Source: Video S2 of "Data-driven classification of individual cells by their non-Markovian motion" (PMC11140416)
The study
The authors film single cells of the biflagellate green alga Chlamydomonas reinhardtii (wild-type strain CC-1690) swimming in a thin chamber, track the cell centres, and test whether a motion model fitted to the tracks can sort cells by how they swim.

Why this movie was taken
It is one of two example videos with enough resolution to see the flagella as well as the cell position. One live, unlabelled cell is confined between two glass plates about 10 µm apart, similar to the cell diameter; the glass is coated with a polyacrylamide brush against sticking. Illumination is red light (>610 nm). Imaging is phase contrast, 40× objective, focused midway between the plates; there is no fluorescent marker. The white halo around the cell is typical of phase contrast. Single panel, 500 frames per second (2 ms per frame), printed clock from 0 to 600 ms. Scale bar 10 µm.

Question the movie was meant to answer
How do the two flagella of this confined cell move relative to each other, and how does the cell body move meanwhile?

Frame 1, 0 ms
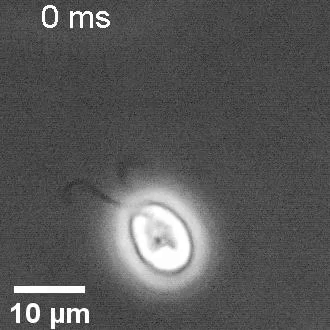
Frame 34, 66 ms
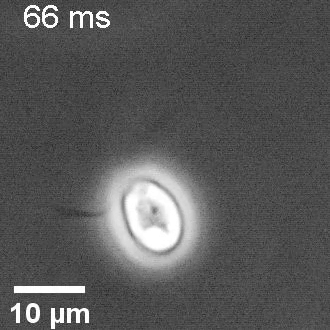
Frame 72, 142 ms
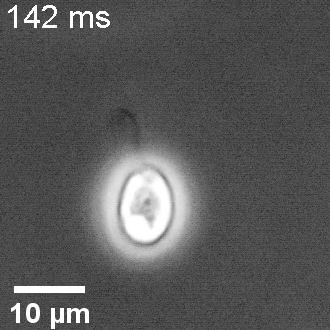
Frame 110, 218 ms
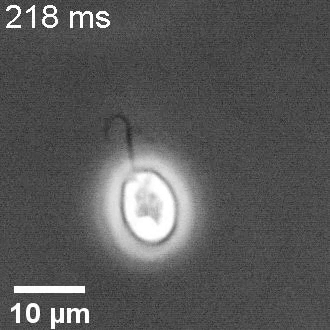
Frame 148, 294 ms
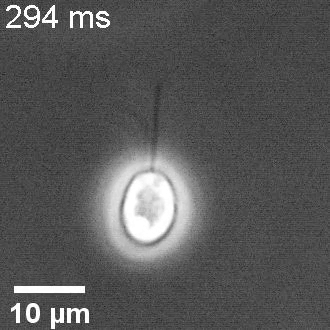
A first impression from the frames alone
Possible eyespot migrating from mid-face to the cell edge, so the body may already be rolling long before 360 ms. Frames: a compact dark dot lies near the midline of the body at 0-50 ms. It sits on the side away from the clear flagellum at 66-84 and 136-222 ms and becomes hard to see near 256-274 ms. A small thickening on the equatorial outline on that same side appears near 290-294 ms, is darkest at 308-324 ms, and remains as a kink at about 342-360 ms. Over the same period the posterior notch of the internal pattern blurs (274-294 ms) and then reappears in a different shape. Established: the Chlamydomonas eyespot is a surface structure near the equator, offset from the flagellar plane and closer to one flagellum, and free cells roll at roughly 1.5-2 turns per second. Inference: if the dot and the edge thickening are the same surface spot, the body rolled about a quarter turn in the first 320 ms. That would weaken note 4's statement that the internal pattern changes little and the summary's claim that no eyespot is available. It could also supply the missing marker of flagellar identity and beat-plane tilt. The dot is not followed continuously in the sampled frames, so the link is tentative.

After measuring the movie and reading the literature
Confined alga turns over on its long axis
In one confined swimming alga the interior ends the 0.6 s clip as roughly the mirror image of how it began, showing that the cell turned over on its long axis, as such cells are already known to do; a dark spot that drifts sideways and a later dark mark on the edge may be one surface spot, but they were not followed into each other.

What could not be tested comes first. Whether the dot is the eyespot needs other illumination or an eyeless mutant, and no second wobbler movie exists. The dot was also not followed into the edge mark: nothing compact is visible from frame 115 to about 144, and part of the path is clipped white.

Chlamydomonas normally spins on its long axis, carrying its single eyespot round. I registered all 301 frames to the cell outline. The dot is real: it is the darkest interior spot in 80 of the first 80 frames. It drifts from 3.8 px left of the midline to about 8 px right by frame 114, equal to 25 degrees on a surface of radius 27 px. It moves along the axis in antiphase to the posterior notch (r = -0.77), which a fitting shift cannot give and which suggests a point near one face of a nodding body.

The edge mark is real too: 18 consecutive frames on the right, none of 301 on the left, at the dot's latitude. But a faint streak coexists with it, and a constant roll would not carry the dot to the edge in time. I put one shared object at 0.6.

The turn-over does not depend on that link. Early and late frames match better mirrored than direct in 9,831 of 9,831 pairs, and never within either period; tilting the image does not change the result. The anterior half is weaker (7,697 pairs). Beat-frequency yaw is 2.8-4.4 degrees in all three windows of frames 141-200 and recovers to 9.8-14.6 in all five later windows, as an edge-on beat plane would give; a switch to the known paddling beat is not excluded, and the decline starts before the strong edge mark. The synchro movie shows no turn-over.

Timing goes partly against the reader. The interior changes sides at frame 200, 398 ms, and keeps most of its early asymmetry up to frame 181. Before 360 ms the evidence is therefore the dot's 25 degrees, plus the edge mark if it is the same spot. No spot was found on the far face afterwards.

The source paper, with all five figures viewed, does not show rolling. An earlier paper on such chambers says that wobblers tend to spin about their body axis, and free cells rotate at 1-2 Hz. The biology is known. What remains is a way of reading roll from the interior, and a hint of uneven roll in one cell; its cause is untested.

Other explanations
(a) The dot is an internal granule and the edge mark another object, body still turning over: 0.3-0.35. For: a faint elongated streak at 13-14 px in frames 131-173, at the dot's latitude, coexists with the edge mark and lies near the constant-rate extrapolation. This touches the reader's own refuting condition. Against: low curvature (about 1-1.7 against 4-5 for the dot in its clear frames), elongated, nearly static; more like a chloroplast margin.
(b) Internal rearrangement without turning: about 0.04. For: weak anterior mirror (7,697 of 9,831). Against: posterior mirror in all pairs within 0.6 s.
(c) Registration, tilt or focus artefact: about 0.03. Against: tilt control, no left-edge change, antiphase dot and notch, synchro contrast. Focus may still explain some of the dot's flicker.
(d) The yaw drop is a change to the known paddling beat rather than an edge-on beat plane: about 0.3; not separated here. It would not make the mirror image.

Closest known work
Nearest: PMC8758135 (opened), CR cells in the same kind of 10 um chamber at 500 fps. It states that wobblers (N = 36, D about 9.9 um) 'tend to spin about their body axis and trace out a near-helical trajectory', rolling and yawing, while synchros (N = 34) swim planarly; its later text says spinning is restricted in H10 chambers compared with another study. Same: rolling of confined wobblers. Different: in the passages read it follows no body spot and gives no roll against time.
PMC7617974 (opened): free cells rotate at 1-2 Hz; eyespot about 45 deg from the beat plane. Unconfined.
PMC3973360 (opened): eyespot used to name cis and trans flagella in pipette-held cells, some filmed through a 622 nm long-pass filter. Marker established; no rolling.
Left as new: only the read-out (mirror-image interior, dot track) and a hint of uneven roll, in one cell.

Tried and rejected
Beat-locked roll rocking: dot x against yaw r at most 0.27, not claimed. Tracking through frames 115-153: failed, tracker wandered to chloroplast texture. Automatic dark spot after frame 115: mostly chloroplast legs. Searching for the spot on the far face after frame 205: none found. Exact end angle from mirror partners: too broad. Roll handedness and cis/trans naming: not decidable without knowing the near face and image inversion. The earlier statement that the interior alone supports an early quarter turn was dropped: its sign changes only at frame 200.

